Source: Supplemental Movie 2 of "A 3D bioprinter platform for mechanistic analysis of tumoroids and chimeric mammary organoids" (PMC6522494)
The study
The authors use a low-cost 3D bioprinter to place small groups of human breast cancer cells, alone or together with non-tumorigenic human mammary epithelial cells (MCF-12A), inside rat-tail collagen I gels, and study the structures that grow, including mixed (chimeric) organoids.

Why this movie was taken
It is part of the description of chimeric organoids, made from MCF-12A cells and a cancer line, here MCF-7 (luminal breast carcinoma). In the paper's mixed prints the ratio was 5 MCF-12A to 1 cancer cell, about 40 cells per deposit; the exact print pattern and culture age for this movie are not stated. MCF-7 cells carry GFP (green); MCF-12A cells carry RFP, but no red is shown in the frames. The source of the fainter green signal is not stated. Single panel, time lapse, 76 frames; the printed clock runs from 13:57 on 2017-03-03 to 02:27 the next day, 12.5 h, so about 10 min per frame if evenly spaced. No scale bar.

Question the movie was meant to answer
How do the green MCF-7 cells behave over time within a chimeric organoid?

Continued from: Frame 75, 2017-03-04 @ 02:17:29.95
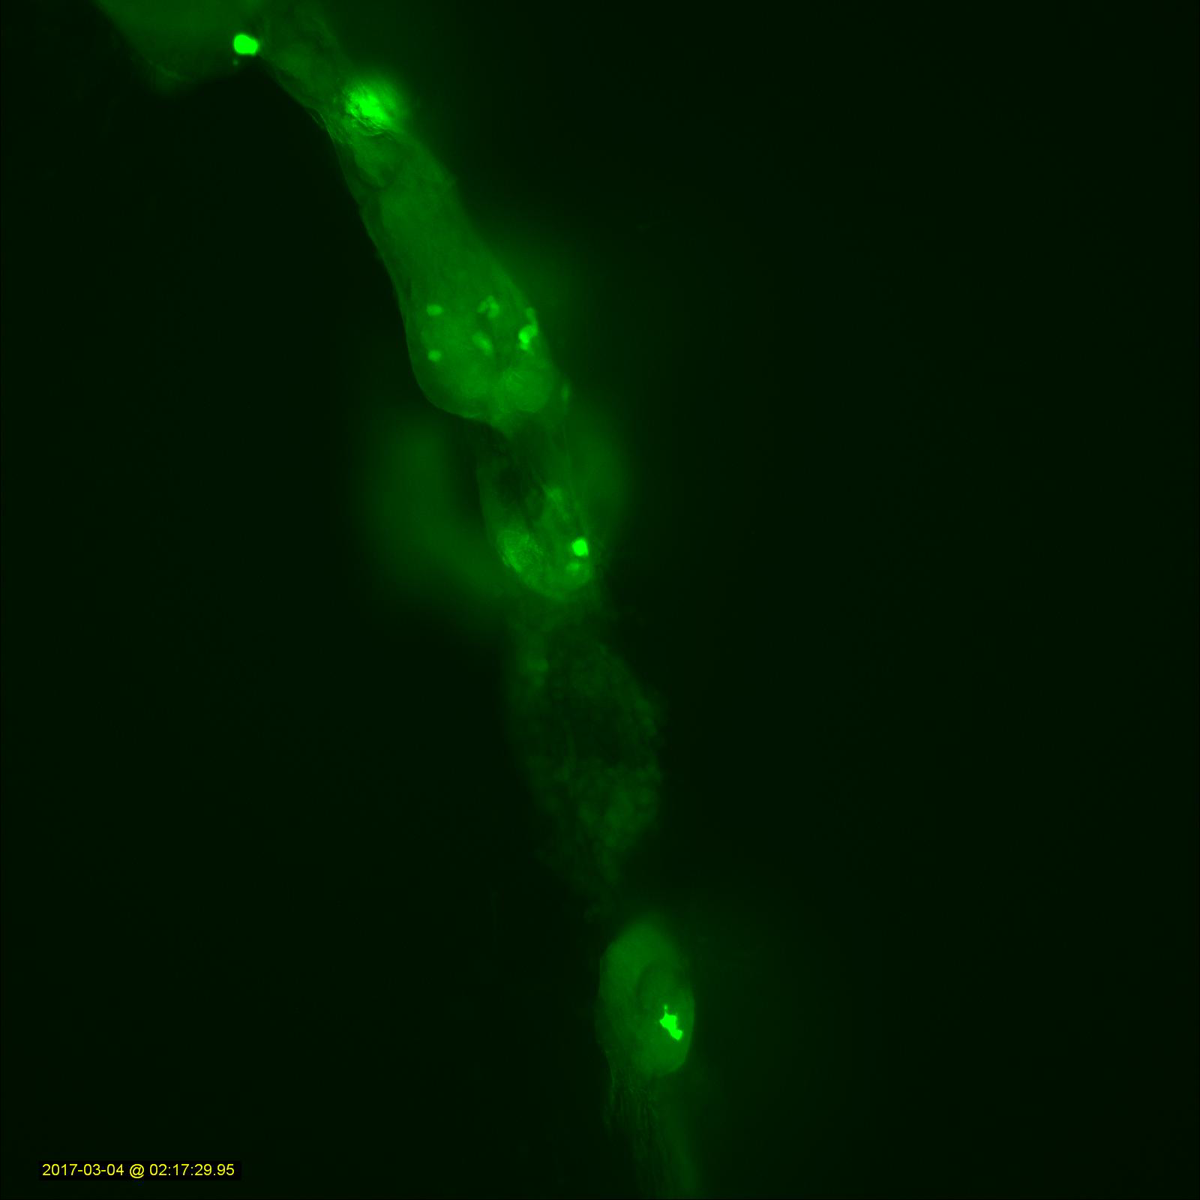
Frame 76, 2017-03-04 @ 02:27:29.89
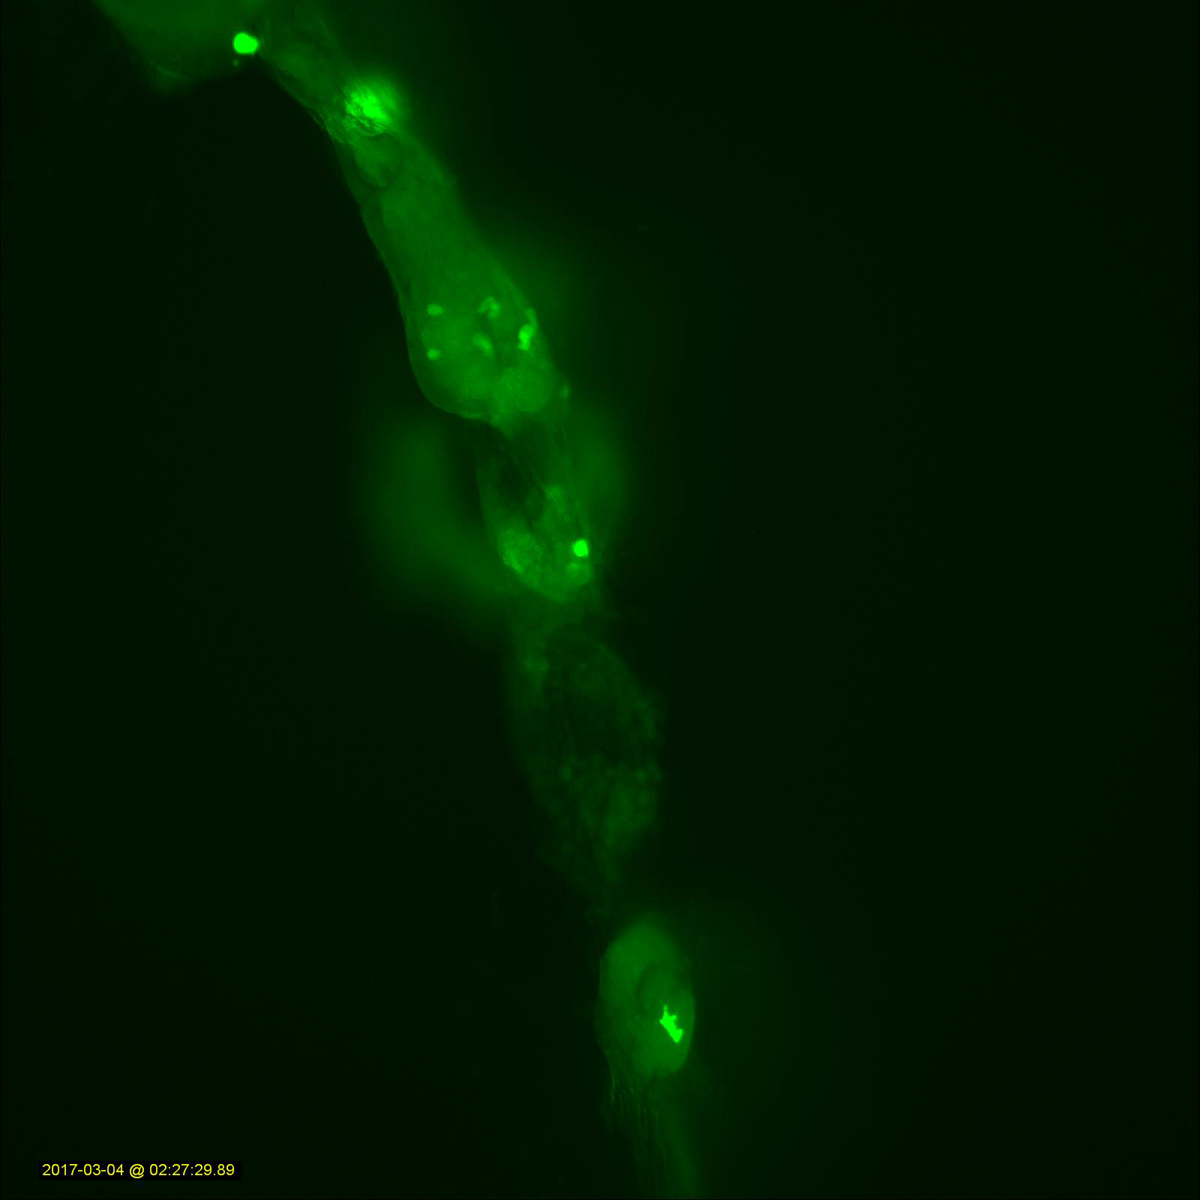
The MCF-7 cells largely hold their places over these last ten minutes, while fine reshaping continues inside the hosts. In the compact patch, the bright knob stays fixed as the arcs along its lower edge become thicker and more irregular strands. Cells there are probably still adjusting their contacts under shared tension, although a small change in depth could do the same.

In the spotted body, the lower flank focus barely moves, and the marginal pair remains two-lobed and in contact. The faint focus on the opposite margin does not slip further, but one ten-minute step is too short to say that the circulation has stopped. The lowest body's focus stays jagged, with more pointed projections. Because its pieces have not dispersed, and it has extended and withdrawn projections before, protrusion by a live cell is favoured, but a dying cell is not excluded.

Over the 12.5 hours, the MCF-7 cells rearrange and sometimes travel several cell widths within hosts. None is seen to complete a bridge crossing, although the cluster in the bridge below the spotted body slipped to that body's tip and was lost from view. Without the RFP signal, MCF-12A cells' part in this remains an inference.

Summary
Mammary epithelial and carcinoma cells form a chain of joined bodies in collagen I. GFP marks the likely MCF-7 cells, which sit in it as one compact patch, scattered cells and isolated foci. Adhesion probably keeps them together while actomyosin tension and crawling rearrange them.

The compact patch fluctuated until about 15:45, then moved up the chain by roughly two-thirds of its own width, forming a knob by about 19:00 and exposing a smooth dim body. From then on the knob stayed put while its edges kept remodelling.

In the spotted body, one focus moved from near a flank to the centre before 16:20. From about 16:50 a focus on one flank climbed some five of its own widths before stalling near midnight; a second followed from about 21:00. After about 00:30 a faint focus on the opposite margin slid the other way. The marginal pair repeatedly rounded up and became two-lobed. The lowest focus extended and withdrew projections, and was jagged from 01:37. Host outlines barely moved, apart from early drift.

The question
The movie answers this partly. The MCF-7 cells mostly stay within their host bodies, yet they are not fixed. The patch relocates as a group (compare 15:57, 17:37 and 19:17), and small foci move differently from others in the same body (14:17 to 15:57; 20:57, 22:57 and 02:17), which drift cannot explain. No bridge crossing is completed in view, and none is seen leaving for the collagen. One small cluster in the bridge below the spotted body slips to that body's tip and is lost from view between 20:57 and 21:47; it may have joined the body or left focus.

The movie does not show whether cells crawl themselves or are carried by MCF-12A neighbours, because no RFP is shown. A single focal view cannot separate sliding from rolling in depth, and division, death and full rotation are unresolved. The absence of invasion applies only to these 12.5 hours.

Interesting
The compact patch moved, then stopped at the narrowing end of its host. MCF-7 cells may cohere more strongly with each other than with neighbours, or local tension may have pulled them there. I am fairly sure of the displacement, but unsure of its cause. Two-colour z-stacks with E-cadherin blocking or myosin inhibition could test this.

Foci on opposite flanks of the spotted body moved in opposite directions, which may be circulation. Large-scale rotation is documented in developing mammary acini [PMC4686989]. Here one focus travelled about half the body's length, but central and upper foci stayed still and gaps between cells changed, so shear with neighbour exchange fits better than rigid turning; confidence is moderate. Tracking nuclei of both lineages in 3D would distinguish them.

The lowest focus began with branched projections, withdrew them, tapered, rounded up and finally turned jagged. Repeated, reversible projections favour a live cell probing its surroundings, but a dying cell is possible at the end; I am confident of the shape changes only. A caspase or membrane-integrity reporter with an actin marker would separate these.

